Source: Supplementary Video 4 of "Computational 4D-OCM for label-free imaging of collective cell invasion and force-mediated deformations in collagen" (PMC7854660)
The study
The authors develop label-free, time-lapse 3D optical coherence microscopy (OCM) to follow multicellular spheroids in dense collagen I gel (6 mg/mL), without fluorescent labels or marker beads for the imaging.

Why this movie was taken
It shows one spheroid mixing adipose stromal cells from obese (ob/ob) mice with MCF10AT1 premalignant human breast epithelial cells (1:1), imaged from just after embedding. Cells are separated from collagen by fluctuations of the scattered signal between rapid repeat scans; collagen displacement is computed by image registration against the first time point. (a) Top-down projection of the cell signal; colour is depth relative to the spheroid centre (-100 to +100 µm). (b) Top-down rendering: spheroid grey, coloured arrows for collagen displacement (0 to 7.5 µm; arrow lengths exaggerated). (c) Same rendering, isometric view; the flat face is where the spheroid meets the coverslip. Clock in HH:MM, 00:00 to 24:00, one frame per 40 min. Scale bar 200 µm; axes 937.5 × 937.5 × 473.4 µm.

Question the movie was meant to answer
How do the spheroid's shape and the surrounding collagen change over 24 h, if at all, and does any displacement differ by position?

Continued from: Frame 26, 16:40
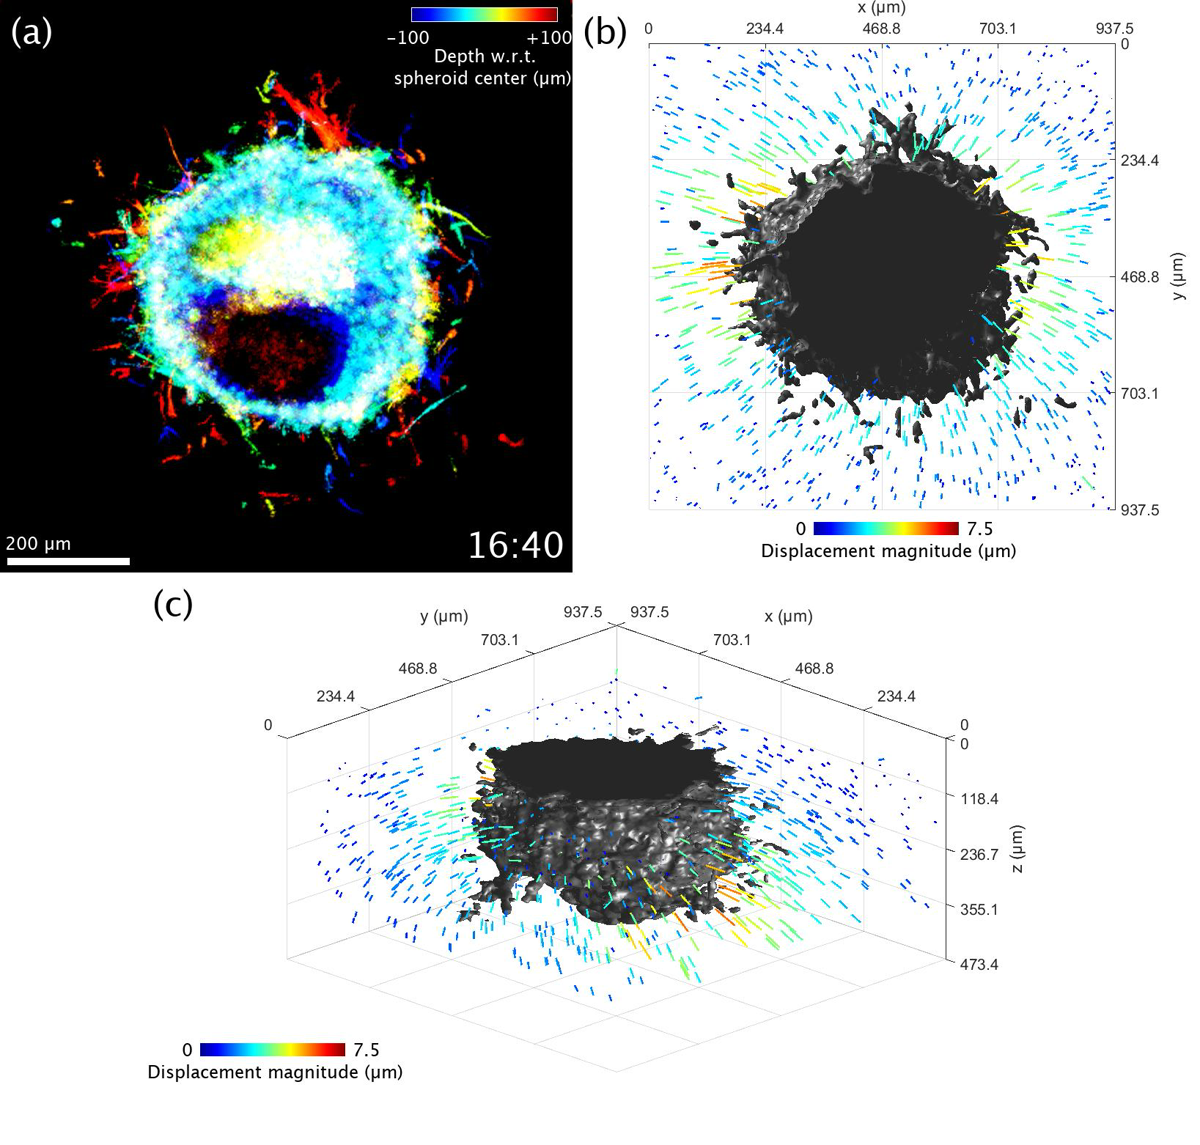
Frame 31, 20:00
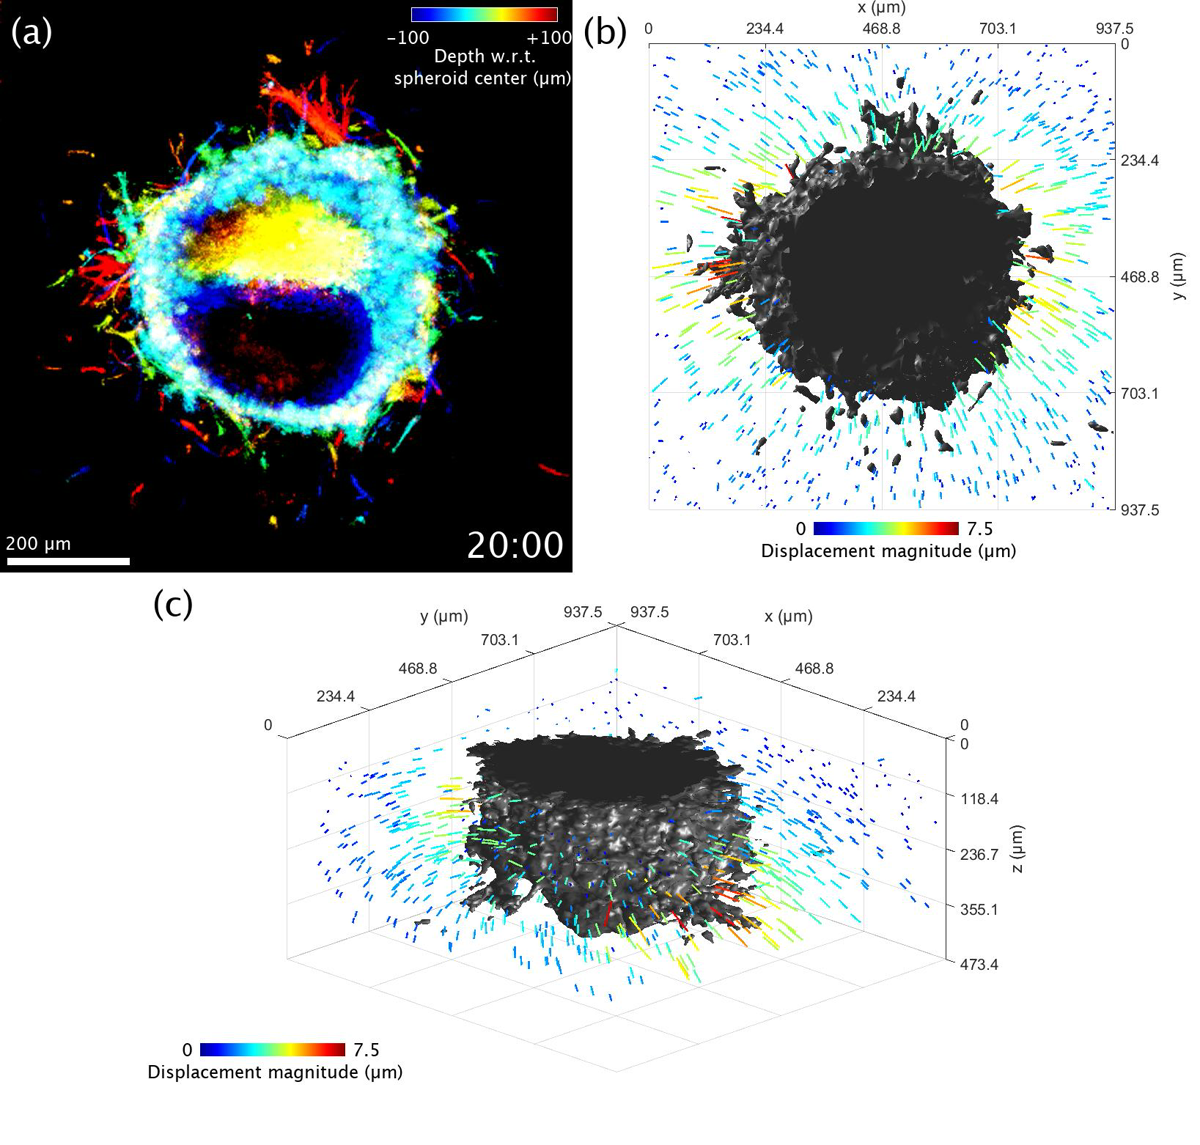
The spheroid's grip on the collagen is still strengthening, and the densest cluster of processes forms where the pull peaks. At the leading flank, deep spikes grow into a fan as adjacent collagen reaches roughly 6-7 µm displacement. The overlap suggests these cells pull hard locally, perhaps along fibres they have aligned, but does not show which came first. Collagen opposite reaches about 5-6 µm, with typical values now matching the leading flank, so their difference survives mainly at the peak. The flank beside the signal-poor interior moves its gel only about 3 µm, and motion near the glass stays small.

One detached, elongated deep cell moves about 80 µm farther out, a persistent track that supports single-cell migration. The long tuft thickens further and stays branched, so collective and single-cell invasion run side by side. The ragged body is now about 540 µm wide, probably through outward spreading of rim cells.

The signal-poor region widens to about 300 µm, and the neighbouring interior loses nearer-glass signal while retaining deeper signal. That weakens simple shadowing further, because a shadow should remove the deeper signal first. It fits a cavity expanding through the core, or spreading cell death, perhaps from poor oxygen or nutrient supply.

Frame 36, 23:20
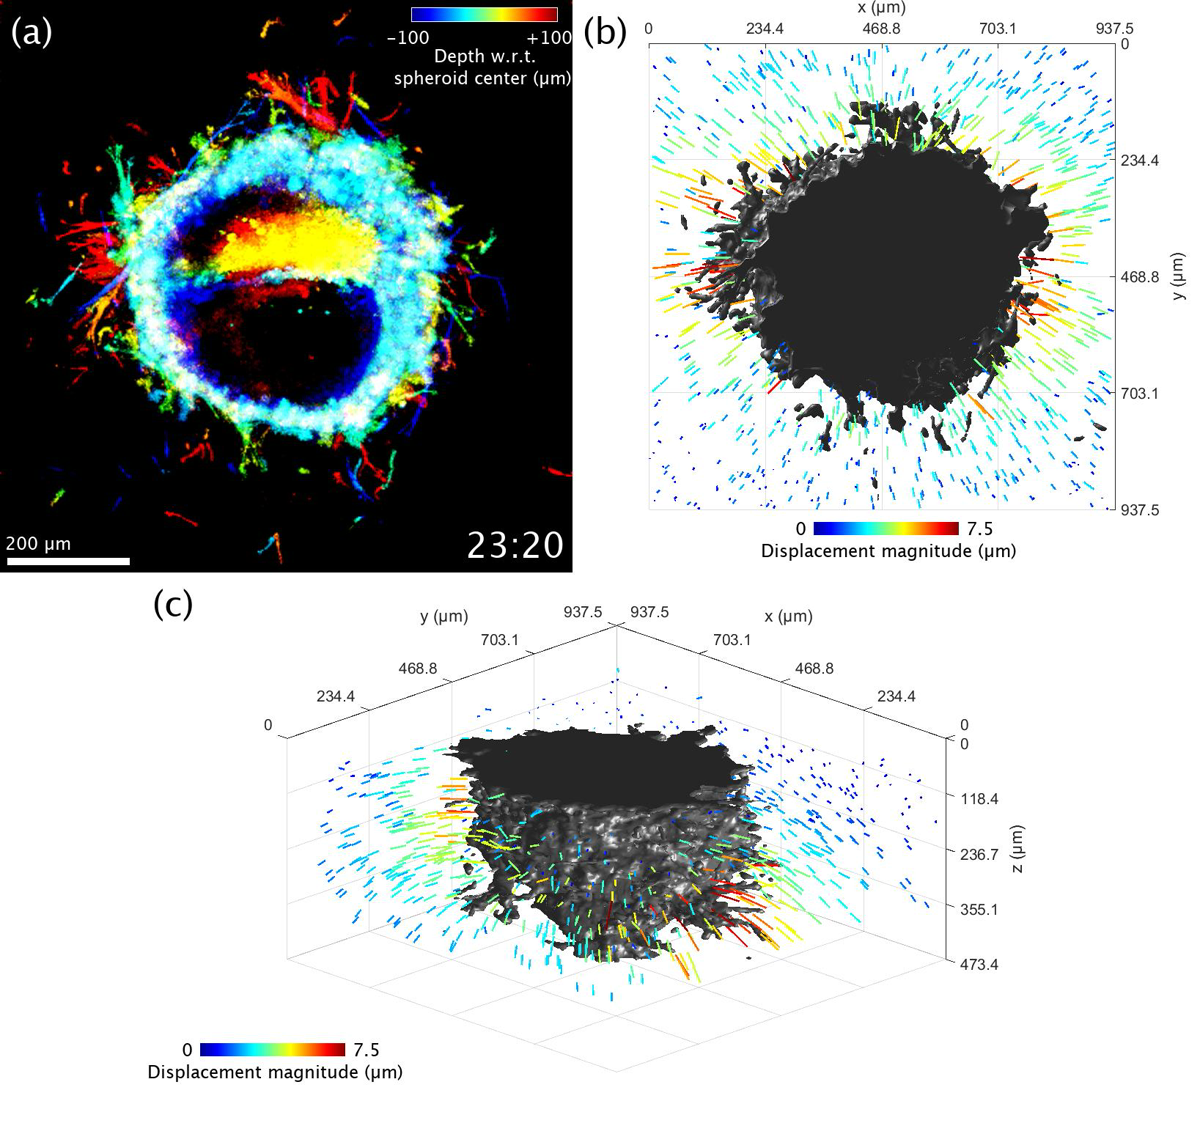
The spheroid is still tightening its matrix after nearly 24 h, with no sign of a plateau, although it gains more slowly than in the first hours. Collagen beside the leading flank reaches about 7-7.5 µm, the top of the scale, so its true peak may be higher. The opposite flank now moves its gel roughly 5.5-6.5 µm, so their difference has narrowed as more surface cells probably join the pull. The flank beside the original signal-poor region remains weakest, mostly below 4 µm. The largest motion still lies away from the glass, consistent with coverslip restraint.

The deep fan of processes at the leading flank becomes denser, and a branched process lengthens nearby. The long tuft splays more broadly, and one isolated cell moves roughly 80 µm sideways around the spheroid, so not all migration is directly outward. The glass contact widens again and the body reaches about 570 µm, so tension and spreading coexist without whole-body shrinkage.

The original signal-poor region keeps growing, but more slowly, to nearly 350 µm. A second patch progressively opens in the neighbouring interior to about 240 µm long, separated from the first by a persistent active band. Its gradual growth fits a second cavity or spreading cell death, though optical effects remain possible.

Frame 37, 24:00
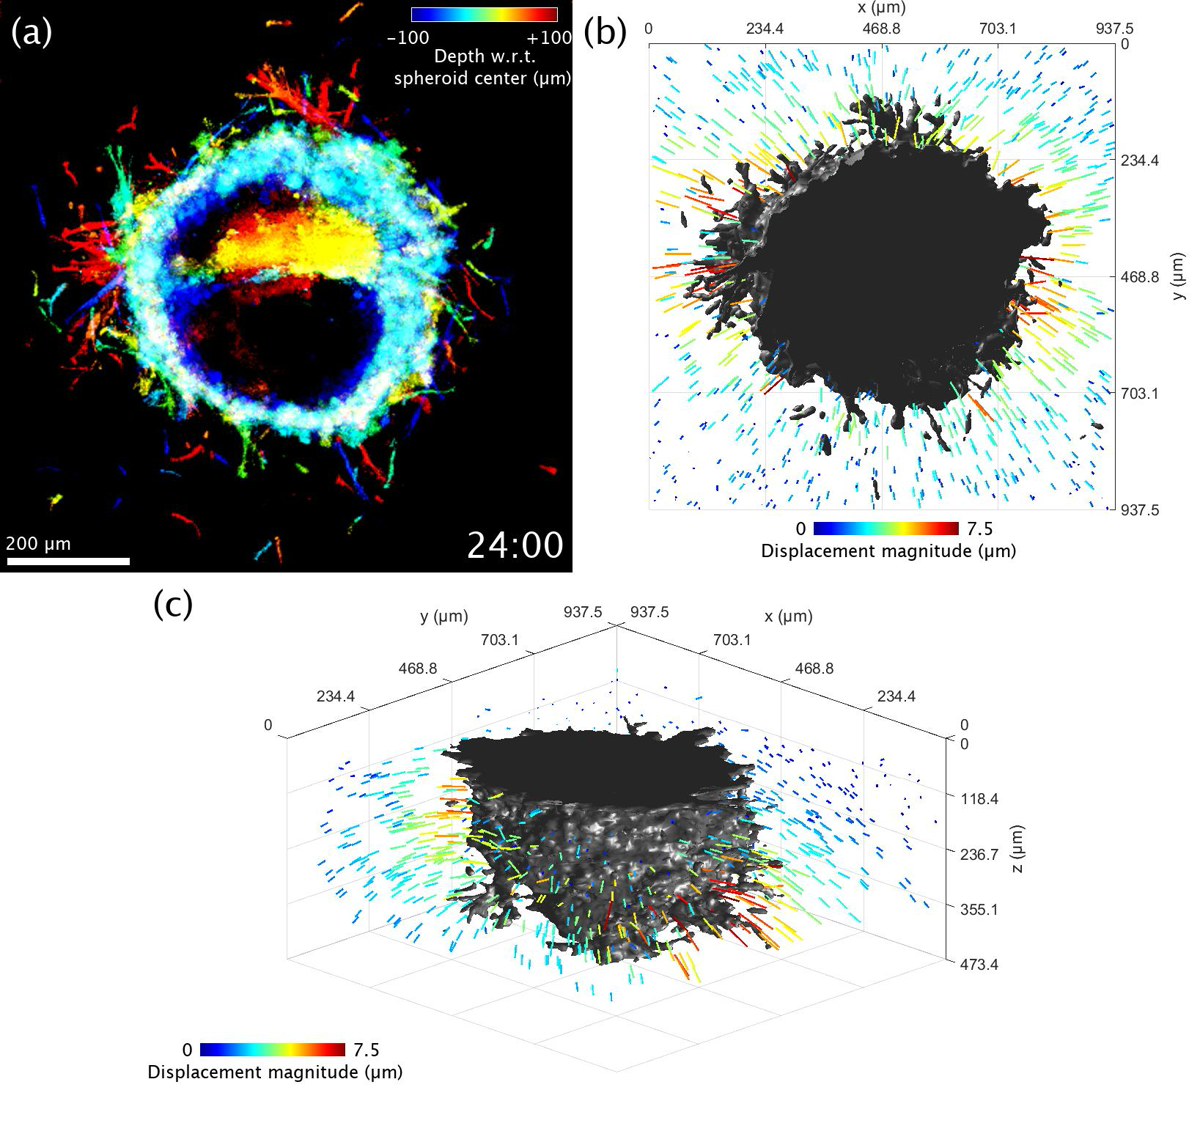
Over the last 40 minutes the spheroid mostly holds its state. Collagen displacement barely changes, still near the top of the scale beside the leading flank and roughly 6 µm at its strongest opposite, so this short step cannot distinguish a plateau from slow continued loading. The deep fan of processes persists, so these cells probably keep their adhesions to the fibres. Elsewhere, cells remodel individually: one process opposite the long tuft looks longer and straighter, while a branched cell beyond the fan loses part of its connecting extension. Neither signal-poor patch clearly enlarges, and the active band between them survives.

Across 24 h, the spheroid developed uneven, long-range inward matrix displacement and scattered single-cell invasion, plus one thick, probably multicellular deep strand, while its body widened by about 150 µm and its core partly emptied of signal. Sustained actomyosin pulling is the likeliest driver, with coverslip restraint explaining the weak motion near the glass. Displacement alone does not give force, and the stromal cells' contribution remains an inference.

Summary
The spheroid couples cell adhesion, probably actomyosin tension, to a collagen network that carries displacement far from the cells. At 00:00 it is compact, about 400 µm wide, with short processes at its rim. By 06:40 surface cells have extended more processes, and radial collagen displacement reaches roughly 3 µm beside the leading flank. By 13:20 that value is 4-5 µm, elongated bodies lie free in the gel, and part of the interior has lost its motion-dependent signal. By 20:00 a deep fan of processes sits where displacement peaks, near 6-7 µm. By 24:00 displacement nears the 7.5 µm scale limit, separate invading cells surround much of the rim, and the body is about 560 µm wide with a much broader glass contact. Displacement is inward: each arrow's outer end stays fixed while its inner end grows toward the spheroid. That supports contraction over outward pushing, as in other tumour spheroids in collagen (PMC7192581), and stromal cells from obese mice are known to be unusually contractile (PMC10252103).

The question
The movie answers this clearly for shape and displacement, partly for mechanism. The spheroid changes from a compact, rounded mass (00:00) to a wider, ragged one with a broad glass face, processes and scattered cells (13:20 to 24:00). Collagen displacement rises throughout, fastest in the first 10 h, and extends far into the gel (06:40 onward). It differs by position: it is largest close to the spheroid and led by one flank (06:40, 13:20). The opposite flank matches it in typical values by 16:40 but not quite at the peak, while the flank beside the first signal-poor region stays weakest, mostly below 4 µm at 24:00. In the isometric view, gel near the coverslip moves least, consistent with restraint by glass. One spheroid cannot show whether this pattern is typical, and displacement alone gives neither force nor the responsible cell type.

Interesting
1. The body widens by roughly 150 µm while nearby collagen moves micrometres in the opposite direction, inward. Rim cells may therefore pass through or degrade the gel, or spread along glass, while pulling. I am confident of the widening and direction, less of the cause. Inhibiting proteases or myosin would test it.

2. The interior loses signal in one patch (about 170 µm at 13:20, about 300 µm at 20:00, near 350 µm at 24:00), then in a second by 24:00, with an active band between. Deeper signal outlasts glass-side signal, which argues against a shadow. Another spheroid of this study hollows in the same way and is nearly free of scattering there, so a fluid-filled cavity is the likeliest reading. Dying cells remain possible, because necrotic spheroid cores also lose this kind of signal (PMC8606131). Confidence is moderate. Raw scattering images of this spheroid, viability stains and histology would distinguish these.

3. Pulling and invasion only partly coincide. The densest deep fan grows where displacement peaks, yet the flank with the most detached cells at 13:20 and 16:40 is weakly displaced, and the thick, probably multicellular tuft lies away from the strongest displacement. Other spheroid work reports that invasion and collagen deformation can be inversely related, with stromal cells favouring single-cell escape (PMC10585335). Confidence is low to moderate. Labelling each cell type, imaging fibres and ablating leader cells would show who acts first.

